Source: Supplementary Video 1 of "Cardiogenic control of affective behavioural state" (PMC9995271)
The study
The authors put the light-sensitive channel ChRmine into mouse heart muscle cells using a virus, with the aim of setting heart rhythm by light from outside the body, and study behaviour and brain activity in these mice.

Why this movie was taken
It is part of the first test of the tool, in a dish. Dissociated neonatal mouse cardiomyocytes were infected with AAV carrying ChRmine-p2A-oScarlet under the mouse cardiac troponin T promoter and filmed three to five days later. The view is a single brightfield panel in grey; no fluorescent marker is shown. Light at 585 nm was given as 10-ms pulses at 5 Hz; the caption refers to these periods as "light ON". The green vertical line at the right edge of the image is not explained. The methods give recording at 100 frames per second, but the playback speed is not stated. There is no clock or scale bar in the frames supplied.

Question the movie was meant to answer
What do the cells do with and without light pulses, and is there any relation in time between the two?

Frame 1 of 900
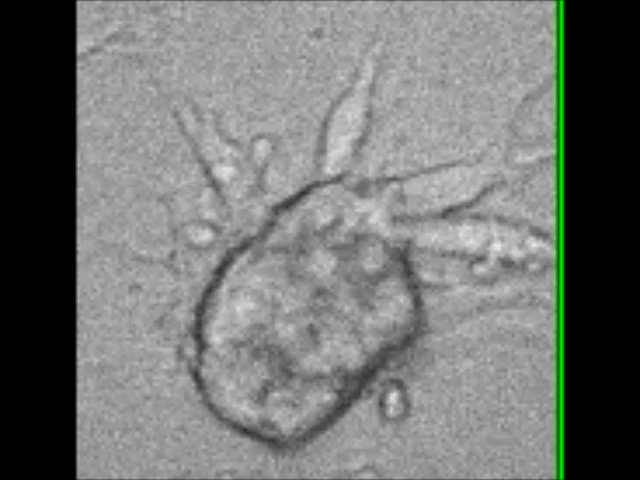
The system is a small clump of neonatal mouse heart muscle cells, which probably beats as one unit. The dish shows a compact, rounded mass with a smooth common edge and a lumpy interior, consistent with many cells packed together, though individual borders can't be resolved. Spindle-shaped cells extend from one side; they could be spread myocytes or fibroblasts, which commonly survive dissociation. Brightfield shows neither ChRmine expression nor which cells are infected.

In such cultures, myocytes often fire spontaneously, and gap junctions spread each action potential between neighbours. Calcium enters through L-type channels, triggers more release from the sarcoplasmic reticulum, and drives actin-myosin shortening; calcium removal then relaxes the cell. ChRmine adds an external trigger: light opens it, cations flow in, and the membrane depolarises, ideally to threshold. Pulses at 5 Hz arrive every 200 ms, so the test is whether each one yields a twitch, whether some are skipped, or whether beating keeps its own timing.

For now the clump is intact and attached, with a well-defined outline. One frame cannot say whether it is relaxed, mid-twitch or quiescent, nor whether light is on, since the line at the image edge is unexplained. This shape is the reference for later movement.

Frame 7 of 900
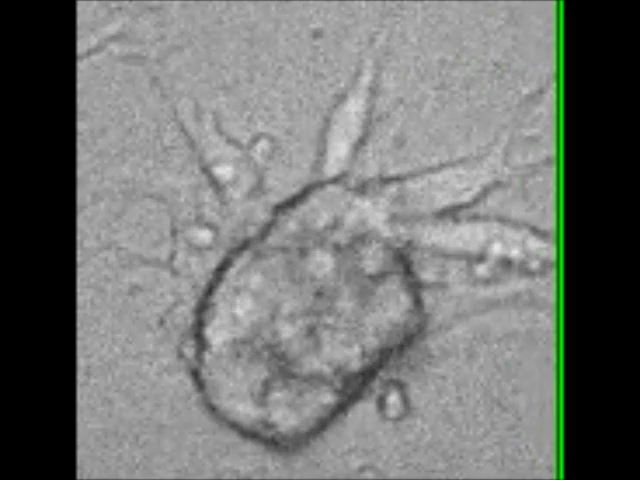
The heart muscle clump does not visibly contract over this interval. Its outline stays in place, the attached spindle cells are not pulled inward, and the slight changes in interior texture are no larger than flicker between neighbouring frames. The cells are probably at rest between beats, with cytosolic calcium too low to drive much cross-bridge cycling. A twitch under way should shorten the clump or tug on its attachments within a few frames.

The stillness says little yet about rhythm. If each movie frame is one recorded frame, these six steps cover only about 60 ms, less than the 200 ms between 5 Hz pulses, so a spontaneously beating or a paced clump could both look quiet here. Brightfield would also miss a depolarisation too small to trigger contraction. The present shape is now a better candidate for the relaxed baseline, though only a later twitch can confirm that.

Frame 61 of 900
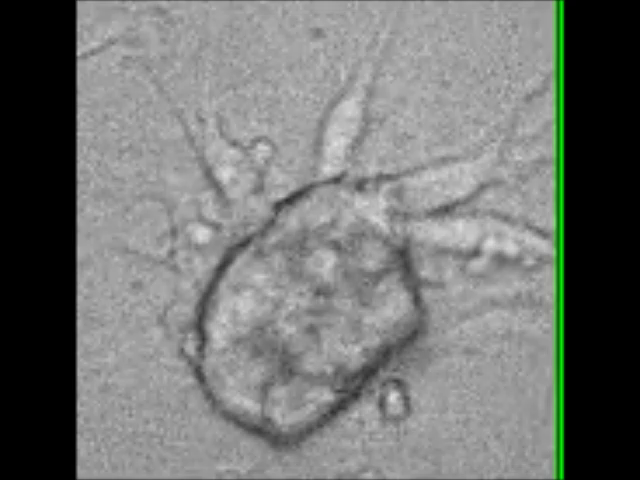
The heart muscle clump is beating: it completes three twitches, peaking near frames 13, 27 and 45, and is just starting a fourth now. In each, the lower margin rises by about 6% of the clump's length, the granules of one attached cell shift toward the clump, and most of the length returns within about four frames. At 61 the clump has shortened only slightly because this beat has barely begun. A loose rounded cell nearby hardly moves, so this is not drift of the whole field. Between twitches the clump returns to its earlier shape, which supports that shape as the relaxed state.

Such a quick onset fits an action potential spreading through coupled myocytes, with calcium release driving cross-bridge cycling across the clump and fast calcium removal ending each beat. The attached cells may be shortening themselves or simply being pulled.

The first intervals, about 14, 18 and 18 frames, are not quite even, and no label marks light, so these beats are probably spontaneous. Contraction alone cannot show what triggered them.

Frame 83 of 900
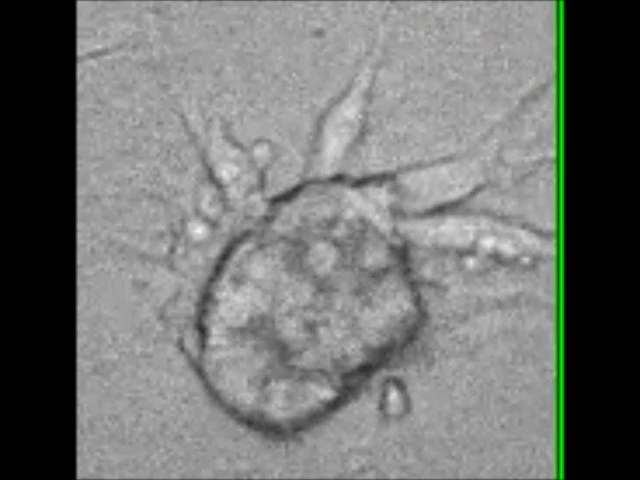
The heart muscle clump finishes the beat that began at 61 and now contracts again. That beat peaks near frame 63 and most of its length is back by 65. The clump then rests near full length until about 81, and by 83 the lower margin has risen toward the attached cells while the sides hardly move, so shortening runs mainly along one axis. The upper spindle cell becomes shorter and a little broader, and the upper margin becomes a sharper arc, perhaps because the clump thickens and shifts in focus. The loose cell beside it hardly moves, which argues against drift.

Near-simultaneous movement at both ends fits electrically coupled myocytes shortening together, with the surrounding cells pulled or contracting too.

The interval between these two beats is about 20 frames, slightly longer than the 14 to 18 before, so the clump is firing repeatedly but not at a fixed rate. That suits its own pacemaking, although the playback rate is not stated and no label shows whether light is on.

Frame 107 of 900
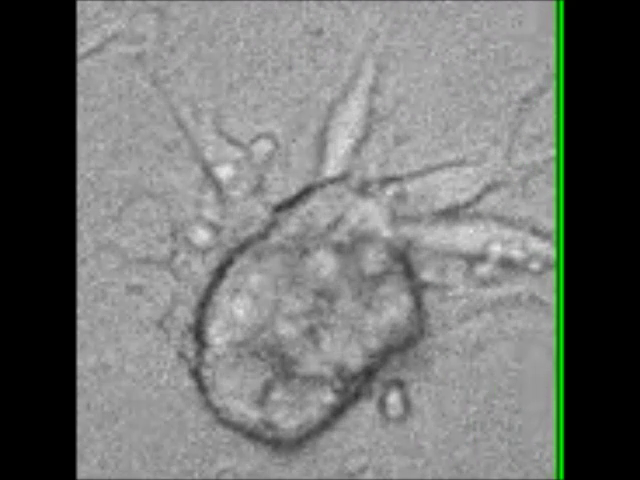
The clump relaxes quickly and then rests. About nine-tenths of the shortening at 83 is already gone by 85: the lower margin moves back outward, the upper spindle cell becomes longer and slimmer, and the granular cells on the flanks ease away from the clump. From then to 107 the remaining changes are close to frame-to-frame flicker, and no further beat occurs.

Underneath, SERCA pumps and sodium-calcium exchange are probably clearing cytosolic calcium, so cross-bridges detach while titin and stretched attachments restore length. The spindle cell was shorter during the twitch and lengthens now, as a coupled myocyte would. Its base is carried sideways with the clump's margin, however, so pulling and tilting could account for part of the change.

This rest has already lasted about 24 frames since the last beat, longer than any earlier interval of 14 to 20. The membrane is probably taking longer to drift to threshold, as expected of an irregular spontaneous pacemaker. No label marks light.

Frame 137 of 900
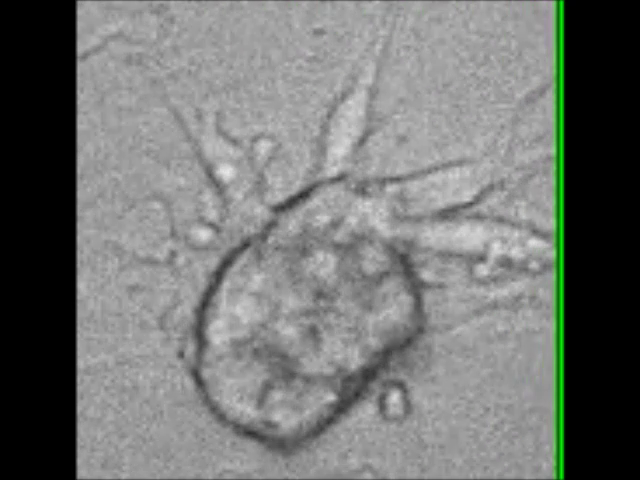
The heart muscle clump beats twice in this interval and is then at rest. The twitches peak near frames 109 and 125: each time the lower margin rises, the granules of the flanking cell move toward the clump and the upper margin sharpens, and the length is largely recovered within about six frames. From 131 to now the clump holds its relaxed length and the attached cells are not drawn inward. Cytosolic calcium is probably back to its resting level, and the membrane is either polarised or drifting toward threshold.

The rhythm is clearly uneven: the wait before 109 was about 26 frames, and the next beat followed after only about 16. A pacemaker made of several coupled myocytes can vary like this; in other work, clusters of mouse heart cells kept beating intervals that fluctuated as much as those of single cells, and sometimes more (PMC8178324). With no light label shown, spontaneous firing is the simplest reading. Evenly spaced pulses could produce such a pattern only by capturing the clump irregularly.

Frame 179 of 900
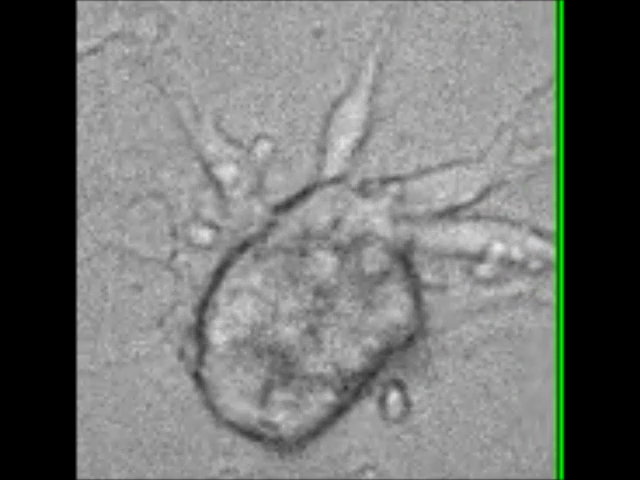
The heart muscle clump beats once, near frame 147, and then stays in a long rest up to now. That twitch matches the earlier ones in size and is essentially over by about 151. From then on the lower margin holds its relaxed position, the upper spindle cell stays long and slim, and small changes in the granules of the flanking cell are within flicker. Resting length matches frame 137, so no lasting shortening has built up, which suggests calcium is well cleared between beats.

The beat came about 22 frames after the one before, and the clump has now been quiet for about 32 frames, its longest pause so far. In other immature heart cells, such as stem-cell-derived myocytes, a very small inward-rectifier potassium current is linked to a depolarised membrane and spontaneous firing (PMC4315032, PMC10751953). A similar slow drift to threshold may be happening here unseen, since brightfield does not report voltage.

No label marks light, so the uneven beating is probably the clump's own.

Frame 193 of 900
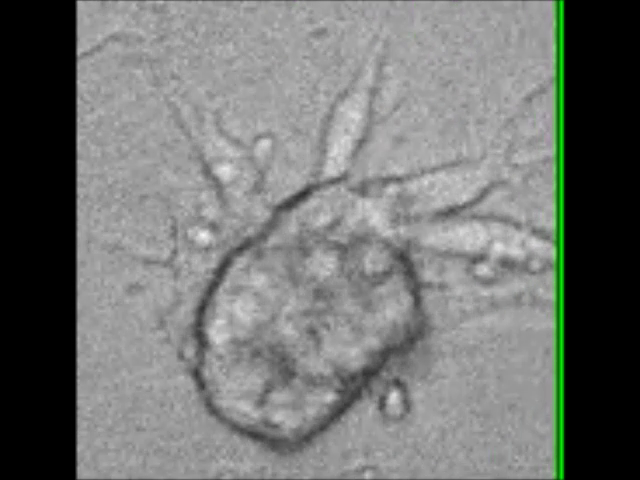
The heart muscle clump fires one beat just after frame 179 and is relaxed again now. By 181 the lower margin has risen by about 5% of the clump's length, the granular flanking cell has moved toward the clump and the upper margin has become a sharper arc. Most of the length is back by 183 to 185, and from 187 on the clump holds its earlier resting position.

The beat ends a wait of about 34 frames, the longest so far, yet it is of ordinary size. That fits an all-or-none action potential: the pacemaker decides when the myocytes reach threshold, while calcium release and cross-bridge cycling then run much the same course each time.

Intervals between beats have now ranged from about 14 to 34 frames. This looks like slow, irregular spontaneous beating, probably with one or more leading cells drifting to threshold at different speeds. No label marks light in this interval, so nothing here points to an external trigger.

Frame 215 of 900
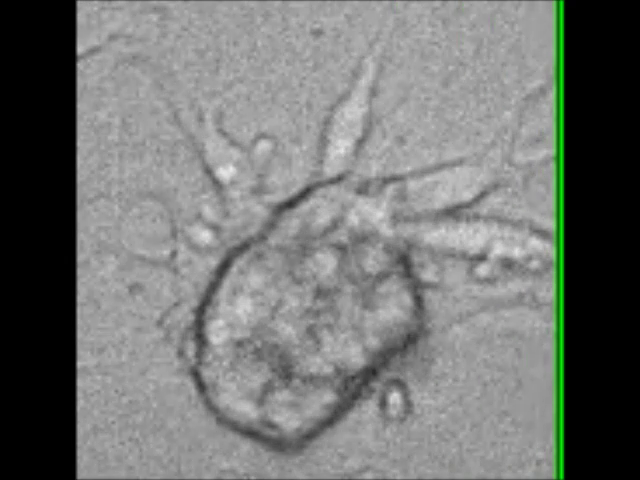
The heart muscle clump beats once, near frame 205, and has returned to diastole. The lower margin rises and the granular flanking cells move toward the clump at 205, the shape is still partly shortened at 207, and by 209 the full length is back. From then to now the lower margin keeps the position it had at 193 and the upper spindle cell stays long. The faint rounded outline now visible beside the clump appears too abruptly to be a cell spreading, so it is probably a change in image clarity.

The beat follows the last one by about 24 frames, within the wide range already seen. The quick return to the same resting length suggests that SERCA and sodium-calcium exchange clear calcium well before the next beat, so each contraction starts from the same baseline.

No label marks light. The uneven intervals still favour self-generated beating by coupled myocytes, although contraction alone does not reveal which cell fires first.

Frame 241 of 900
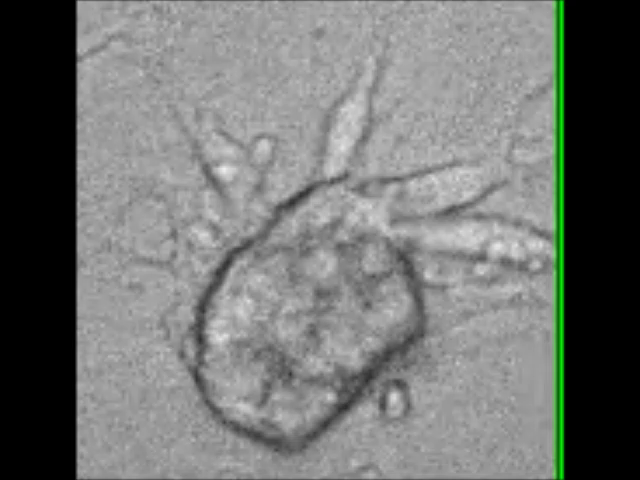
The heart muscle clump beats once, near frame 231, and is relaxed again now. The lower margin rises, the flanking granular cell moves toward the clump and the upper margin sharpens at 231; by about 235 the clump has regained its length. From 235 to now its lower tip and sides stay where they were at 215, and the upper spindle cell remains long and slim. The granules of one flanking cell look crisper, but without a matching movement of the clump this is probably image clarity rather than contraction.

The wait since the previous beat was about 26 frames. The last several intervals have mostly been longer than the first ones, so the clump's own pacemaking may be slowing, perhaps because its leading cells take longer to reach threshold. With so few beats and no measure of voltage, this is only a tendency.

The unchanged resting length suggests that calcium is low between beats and that no residual tension is building up. No label marks light.

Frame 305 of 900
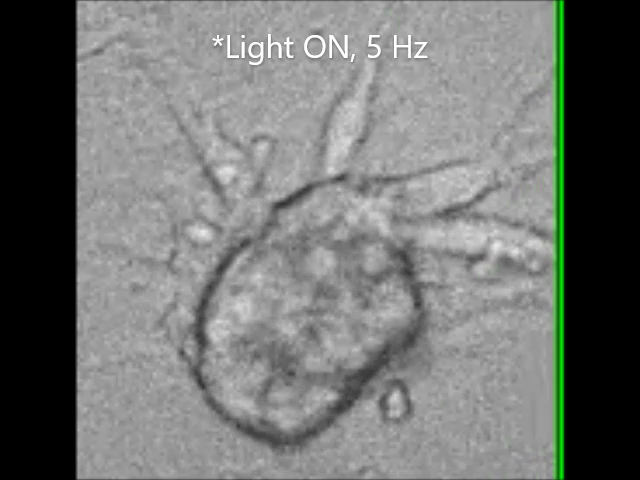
The heart muscle clump fires one more beat without a label, near frame 283, and then its first beat under a label stating light is on at 5 Hz. The beat at 283 ends a pause of about 52 frames, the longest yet. The label slides in and is in place by about 297; the clump is at its resting length at 301, has shortened by about 6% of its length at 303, and has nearly relaxed by 305. The near-full return argues against sustained contracture.

Probably each pulse opens ChRmine, the cation inflow carries coupled myocytes to threshold, and calcium entry and release drive a twitch. Brightfield cannot show those steps. This beat comes about 20 frames after the one before, well inside the spontaneous range of 14 to 52, so by itself it cannot prove capture by light.

If the movie plays near real time at about 30 frames per second (a guess), 5 Hz means one pulse every six frames. The whole twitch takes about that long, so a beat on every pulse would leave little time for rest.

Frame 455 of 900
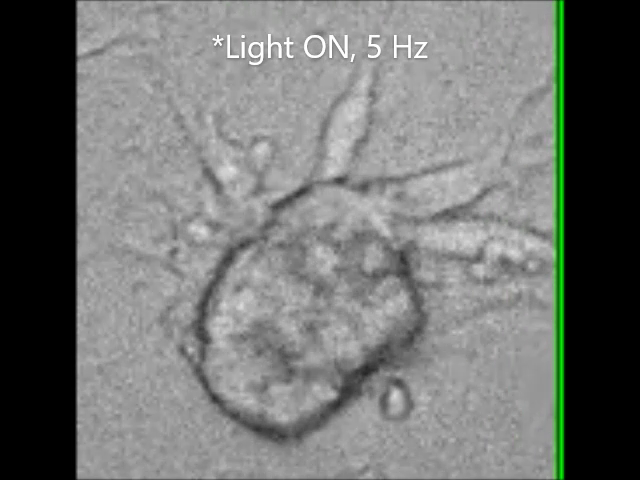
The heart muscle clump has beaten every six frames throughout the labelled light, about 25 more times without a skipped beat, and no longer relaxes fully in between. At 451 the lower margin is still about 2% of the clump's length short of its rest before light, whereas at 305 it was almost back. The clump shortens sharply by 453 as the lower margin rises and the upper spindle cell broadens, and much of the length returns by 455, at the same phase as 449. The other edges also sit slightly inward, so this is a real shift in diastolic length rather than drift.

The twitches show no sign of fatigue: each adds about 6 to 7% shortening on top of the raised baseline. An even six-frame rhythm after intervals of 14 to 52 strongly suggests that pulses set the beat, and matches 5 Hz at the guessed 30 frames per second.

Probably each flash opens ChRmine long enough to bring coupled myocytes to threshold. ChRmine is known to close slowly (PMC9385719), so some depolarising current may linger between flashes. Calcium may also remain above its resting level, because each beat starts before the last is fully cleared. Individual flashes are not visible, so one-to-one capture remains an inference.

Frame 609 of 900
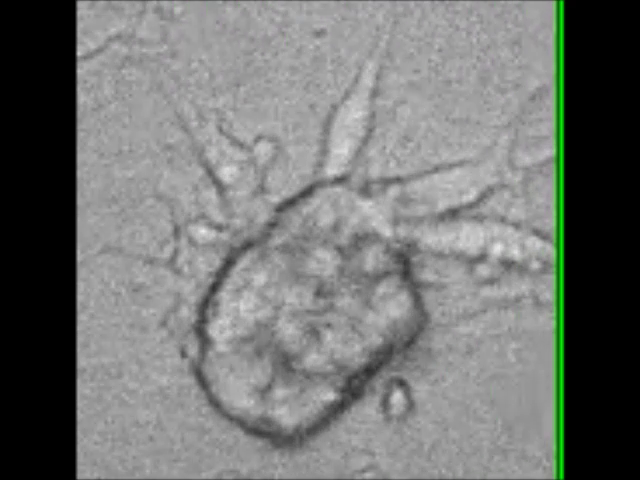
The heart muscle clump keeps its six-frame rhythm to the end of the label, about 24 more beats with none skipped, then stops and begins to relax. The last twitch is near 597, just as the label slides away, and the label is gone by 601. Most of that twitch is over by about 601 to 603, but at 609 the lower margin is still nearly 2% of the clump's length short of its rest before light. The clump therefore has a fast recovery lasting a few frames and a slower remainder.

The abrupt stop, with no extra fast beats, supports a rhythm that depends on light: with ChRmine closed, the myocytes probably no longer receive the depolarising current that brought them to threshold six frames apart. Fast spontaneous beating that merely began around the same time is now much less likely.

The residual shortening could reflect calcium still above resting level, slowly detaching cross-bridges or slow elastic recoil. Late in the train the clump was also somewhat shorter two frames after each peak, as if relaxation were slowing, though a small shift in the timing of the peak could look the same.

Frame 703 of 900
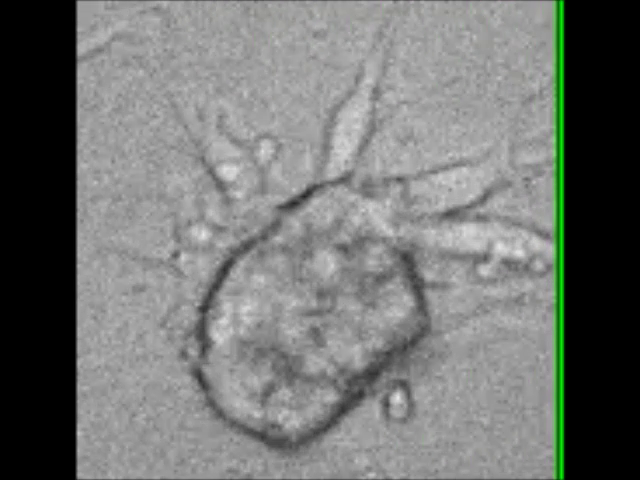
The heart muscle clump makes no beat at all from 609 to now, and it slowly regains its full resting length. The lower margin creeps outward with a time constant of about 28 frames, roughly one second at the guessed 30 frames per second, and reaches its position before light by about 670. From 697 to now the lower tip, sides and upper spindle cell hold that length. Such slow lengthening outlasts the twitch itself many times over, so it probably reflects slow clearance of calcium left by the fast beating or slow elastic recovery.

This strengthens the case that the rapid beating depended on light: with ChRmine closed, the myocytes probably lack the inward current that carried them quickly to threshold.

The clump has now been silent for more than 100 frames since the last labelled beat, twice its longest pause before light. In other cardiac preparations, fast pacing can temporarily suppress automaticity, presumably by hyperpolarising the membrane (PMC4332283); sodium-potassium pump current is one candidate. That may be happening here, but the clump's own beats were already becoming sparse before light.

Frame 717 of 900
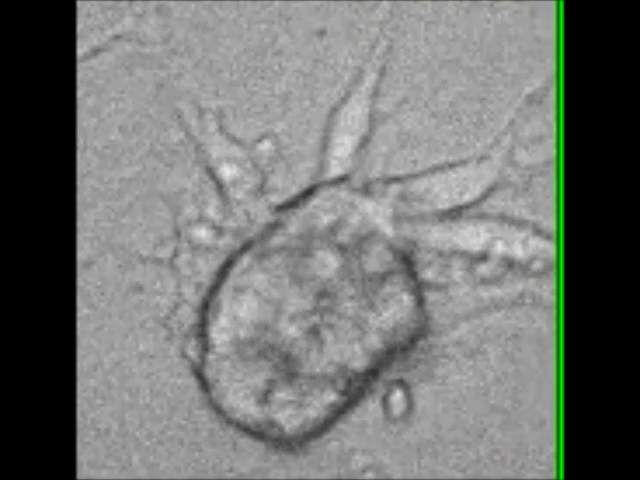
The heart muscle clump beats on its own again, ending the long silence after light. At 705, with no label, the lower margin is raised by about 7% of the clump's length, the granules of the flanking cell have moved toward the clump, and the upper spindle cell is shorter. Most of the length is back by 707, and from 711 to now the clump is at rest, with the flanking cells not drawn inward.

The beat comes about 108 frames after the last labelled one. The contraction is at least as large as the unlit beats before light, so the long pause was not a failure of calcium release or of the contractile machinery. The myocytes probably remained able to respond but took longer to reach threshold. That would suit temporary suppression of pacemaking by the fast beating, or simply a slow spontaneous rhythm.

A single isolated twitch, followed by rest, also differs sharply from beating every six frames under light and supports a fast rhythm that needs the pulses.

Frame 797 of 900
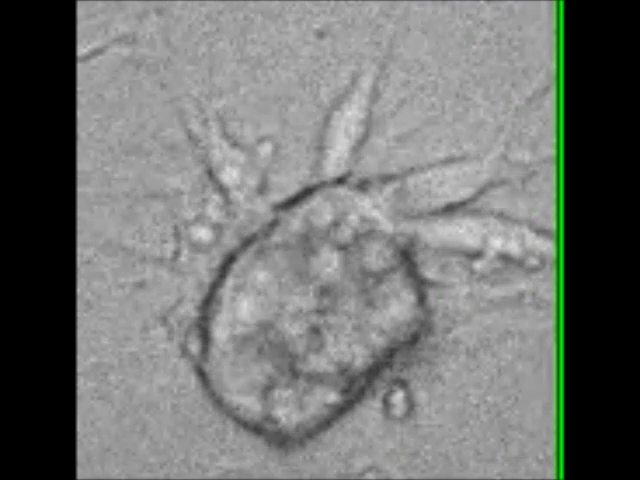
The heart muscle clump rests for almost the whole interval and is just starting another beat now. From 717 to 795 its lower tip and sides hold the resting position, with no twitch and no label. At 797 the lower margin has begun to rise and the granules of the flanking cell have shifted toward the clump, both beyond the flicker of the frames before, while the upper spindle cell is only slightly changed.

The rest since the beat at 705 lasted about 92 frames, nearly as long as the first pause after light and far longer than the intervals before it. Spontaneous pacemaking is therefore present but still slow. A short-lived suppression that ends with the first beat would not explain this; a slower recovery, or a gradual slowing that had begun earlier, would.

Resting length stays stable well after the stimulated beating, which argues against delayed contracture and suggests that calcium is low between beats. Without ChRmine current, the myocytes probably drift to threshold only occasionally.

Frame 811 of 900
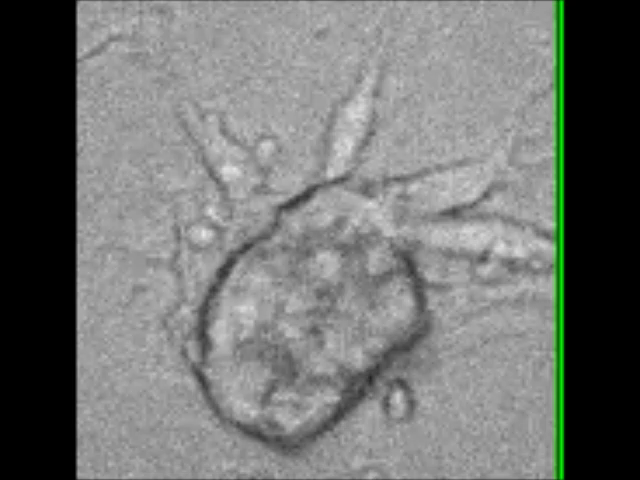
The heart muscle clump completes the beat that began at 797 and returns to diastole. With no light label, the lower margin is raised most near 799, by about 6% of the clump's length, and the flanking granular cell is drawn toward the clump. Most of the length is back by 801, a small remainder fades by about 809, and at 811 the clump is at rest with the upper spindle cell long and slim.

This is the second spontaneous beat since the light ended, about 94 frames after the first. Its size resembles the unlit beats before light, so excitation-contraction coupling appears intact; what has changed is how often the clump reaches threshold. The pacemaking cells may still be held back after the fast beating, or their rhythm may have been slowing anyway.

After relaxation, calcium is probably low and most cross-bridges are detached. The isolated beat, with no second one six frames later, again contrasts with the rhythm under light.

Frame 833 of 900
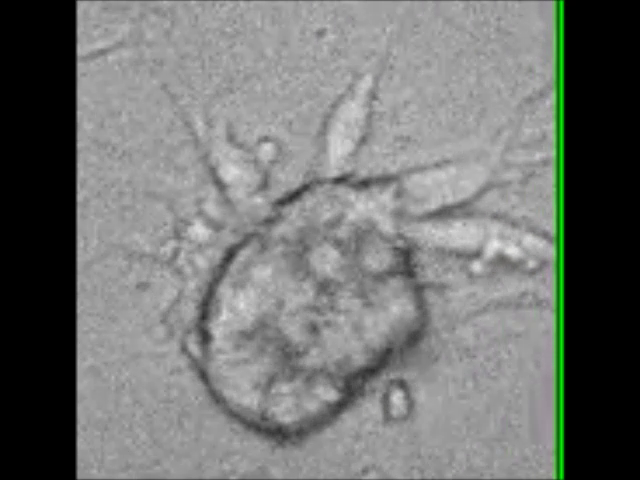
The heart muscle clump contracts again without a light label, its third spontaneous beat since the light ended. It rests until 829; shortening is just beginning at 831, and by 833 the lower margin has risen and the upper spindle cell is shorter and broader. The upper margin sharpens into an arc and the flanking granular cells shift, much as at frame 83, while the loose cell beside the clump hardly moves, arguing against drift.

Probably one or more myocytes drifted to threshold, and gap junctions carried the action potential through the clump, releasing calcium almost together. Similar shortening with and without the label suggests that light changes when beats start, while the downstream contraction machinery is shared.

The beat comes only about 33 frames after the one near 799, compared with about 108 and 94 frames for the two waits before it. The clump's own pacemaking has therefore survived the stimulated beating and may be picking up again, though one short interval is not a trend. Relaxation has not been seen yet.

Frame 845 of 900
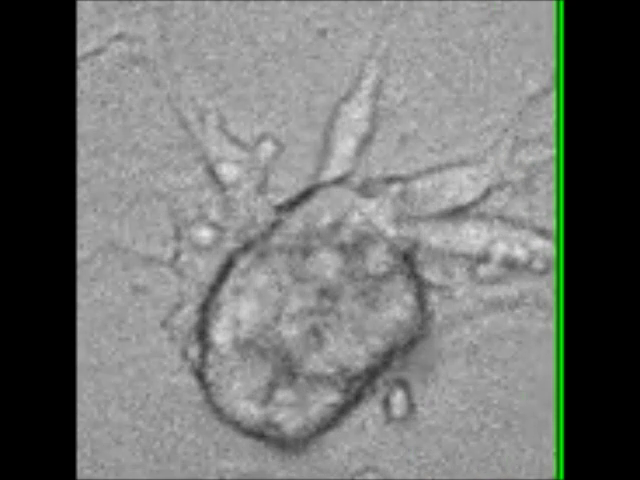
The heart muscle clump has relaxed, completing the label-free beat that began near 831. Most of the recovery is already over by 835: the lower tip has moved back outward, the upper spindle cell is longer and slimmer, and the granules of the flanking cells have eased away from the clump. From 839 to 845 the remaining changes are close to flicker.

SERCA and sodium-calcium exchange are probably clearing calcium, so cross-bridges detach and elastic recoil restores length. The beat relaxes as completely as those before light, so calcium handling shows no visible sign of lasting harm from the stimulated period.

On the guessed six-frame spacing, a 5 Hz rhythm would bring new twitches near 838 and 844, yet the clump stays long throughout. This was a single spontaneous beat followed by diastole, in contrast with the rapid, incompletely relaxed beating under light. With a full rest available, the clump returns to its baseline within a few frames.

